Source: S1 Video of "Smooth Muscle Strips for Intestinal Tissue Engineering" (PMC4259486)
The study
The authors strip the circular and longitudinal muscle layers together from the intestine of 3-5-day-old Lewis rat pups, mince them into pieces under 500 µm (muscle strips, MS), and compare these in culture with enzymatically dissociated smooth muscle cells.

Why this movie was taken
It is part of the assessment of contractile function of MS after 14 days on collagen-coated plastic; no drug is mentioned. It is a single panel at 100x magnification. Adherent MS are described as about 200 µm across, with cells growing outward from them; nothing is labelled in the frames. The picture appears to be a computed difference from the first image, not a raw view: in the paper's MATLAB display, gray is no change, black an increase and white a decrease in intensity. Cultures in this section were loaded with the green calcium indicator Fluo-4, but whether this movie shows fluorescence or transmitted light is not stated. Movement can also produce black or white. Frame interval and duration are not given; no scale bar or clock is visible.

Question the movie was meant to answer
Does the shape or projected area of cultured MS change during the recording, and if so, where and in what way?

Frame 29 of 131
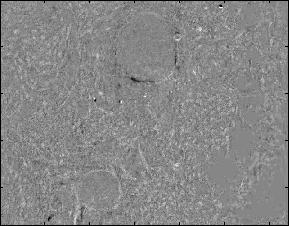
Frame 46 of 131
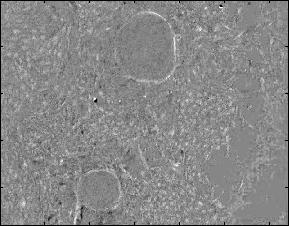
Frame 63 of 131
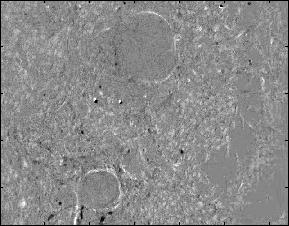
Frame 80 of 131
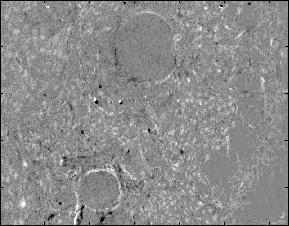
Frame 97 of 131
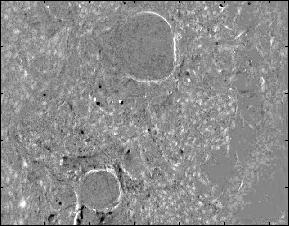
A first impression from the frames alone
Two neighbouring strips cycle at different rates with a drifting phase, not a locked 2:1 rhythm. The larger strip reverses near 20, 41, 64, 87 and 110-111, a mean of about 22.6 frames. The smaller strip shifts toward black near 19, 33, 44, 57, 66, 80, 94, 107 and 119, a mean of about 12.5. The ratio is about 1.8. The nearest small-strip event falls 1 frame before, 3 after, 2 after, about 7 away and 3-4 before successive large-strip beats. This suggests separate pacemakers with weak or no coupling through the outgrowing cells. The small-strip signal is weak and its intervals vary from 9 to 14 frames.

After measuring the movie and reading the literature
Two neighbouring muscle pieces beat out of step
In one dish of cultured rat-gut muscle, a large piece contracts about every 3.8 seconds while a smaller piece nearby cycles about every 2.1 seconds, and the timing between them slides through three quarters of a cycle, so the two are not tied in a simple two-to-one rhythm.

The causal test is missing: nothing in this study cuts the tissue between strips or blocks a pacemaker, so coupling and mechanism stay untested. What can be tested is timing, in one pair of strips.

The movie shows two strips; the paper follows only the larger. After removing brightness changes shared by the field, the larger strip's rim gives five contractions, mean spacing 22.7 frames. The smaller strip and the tissue below it darken together ten times, every 12.4 frames. By the axis of Fig 6 these are about 3.8 s and 2.1 s. The fast signal carries 68-74% of the corrected variance in those regions. Of 300 random discs, four approached it, all beside the small strip or its strands; 191 distant ones stayed below 0.15.

Successive large beats fall at 0.00, 0.71, 0.60, 0.40 and 0.26 of the small cycle. A 2:1 lock cannot give this unless timing errs by about three frames, and regions agree to about one. The slope, 1.77-1.87 small cycles per large beat, still admits 9:5 or 11:6. So two rhythm sources not locked 2:1 are well supported here. Separate pacemakers with weak coupling 'through the outgrowing cells' is inference. The gap between strips shows neither rhythm above about 0.5 gray level, but a weaker one would be missed, and smaller discs near the large strip hint at its rhythm.

The other movies do not extend the claim. Only S2 has two rhythmic bodies. Their mean rates do not differ measurably and their phase, though it moves from 0.43 to 0.70 over ten beats, is flat for beats 5-9. Loose one-to-one coupling fits as well as independence. Dissociated cells (S3) show no rhythm; S4 after carbachol shows none; S5 has one rhythmic body.

The paper reports the large strip's contractions and says waves often synchronised; in the text read it does not mention neighbours at different rates. Its Fig 4 shows a neural and glial cord between two strips in another culture, so links can exist. Chick organoids with independent rhythms synchronised when fused or bridged by muscle cells, mouse clusters have a spread of periods, and intestine desynchronises where coupling is low. This is a new case of a known kind: one rat pair, 14 days in culture, not locked 2:1. Longer recordings of many pairs, then cutting the layer between them, would settle coupling.

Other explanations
1) Noisy 2:1 lock, or every other wave blocked before the large strip. For: ratio near 2; with 3-frame jitter the drift occurs in 3% and the phase spread in 8% of simulations. Against: with 2-frame jitter 0.1% and 0.9%; regions agree to about 1 frame. About 3%. 2) Higher-order lock, 9:5 or 11:6. For: slope 1.82, residuals at most 0.06 cycle, slope range includes both. Against: no independent sign; would need coupling that nothing here shows. About 8%. 3) Display scaling, codec or illumination. For: dips at frames 4 and 66, 18-frame spikes. Against: both rhythms are local; 191 distant discs lack the fast one. About 1%. 4) Passive dragging of the small strip by the large. Against: power at 20-26 frames is 0.03 or less in the small interior and the tissue below, though 0.10 on its rim. About 1%. 5) Motion rather than calcium as the small-strip signal: lower and left tissue darken together while the right rim is nearly opposite in phase; both may contribute, and timing is unaffected.

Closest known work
Nearest: PMC12373395 (opened), chick hindgut muscle organoids. Two separate organoids had independent, out-of-phase calcium rhythms and synchronised after fusion; three unfused ones synchronised once smooth muscle cells bridged them. Same: neighbouring gut-muscle bodies with separate rhythms. Differs: chick, embryonic, direct test of bridging. Left as new: one rat pair at 14 days, unequal rates, not 2:1 locked. PMC5931477 (opened): mouse muscularis clusters with a distribution of periods per cluster, and calcium passing one by one through correlated clusters; no pairwise phase analysis in the passages read. PMC7494877 (opened): whole intestine desynchronises at points of low coupling. PMC6131399 (opened): cultured ICC and muscle; denser seeding formed networks and coordinated pacing sooner. PMC4740389 (not opened; search listing): weakly coupled oscillator model.

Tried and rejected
Codec, display scaling and common brightness as causes: rejected. Passive dragging: rejected. 2:1 lock: rejected for jitter up to about 2 frames. Effect of large beats on small intervals: inconclusive. Rhythm in the gap: four gap discs had no detectable 12- or 23-frame rhythm, and an injected one would have been found at 0.33-0.49 gray level SD (12-frame, 12-18% of the signal below the small strip) or 0.35-0.46 (23-frame); anything weaker would be missed. Smaller discs on the line between strips gave band power up to 0.25 (23-frame, 16 pixels past the rim) and 0.21, not matched to a null. S2: one automatic event at frame 87.5 split a 20-frame interval and was removed by hand; background discs in S2 carry a faint similar rhythm, perhaps scattered light, so they are imperfect controls.

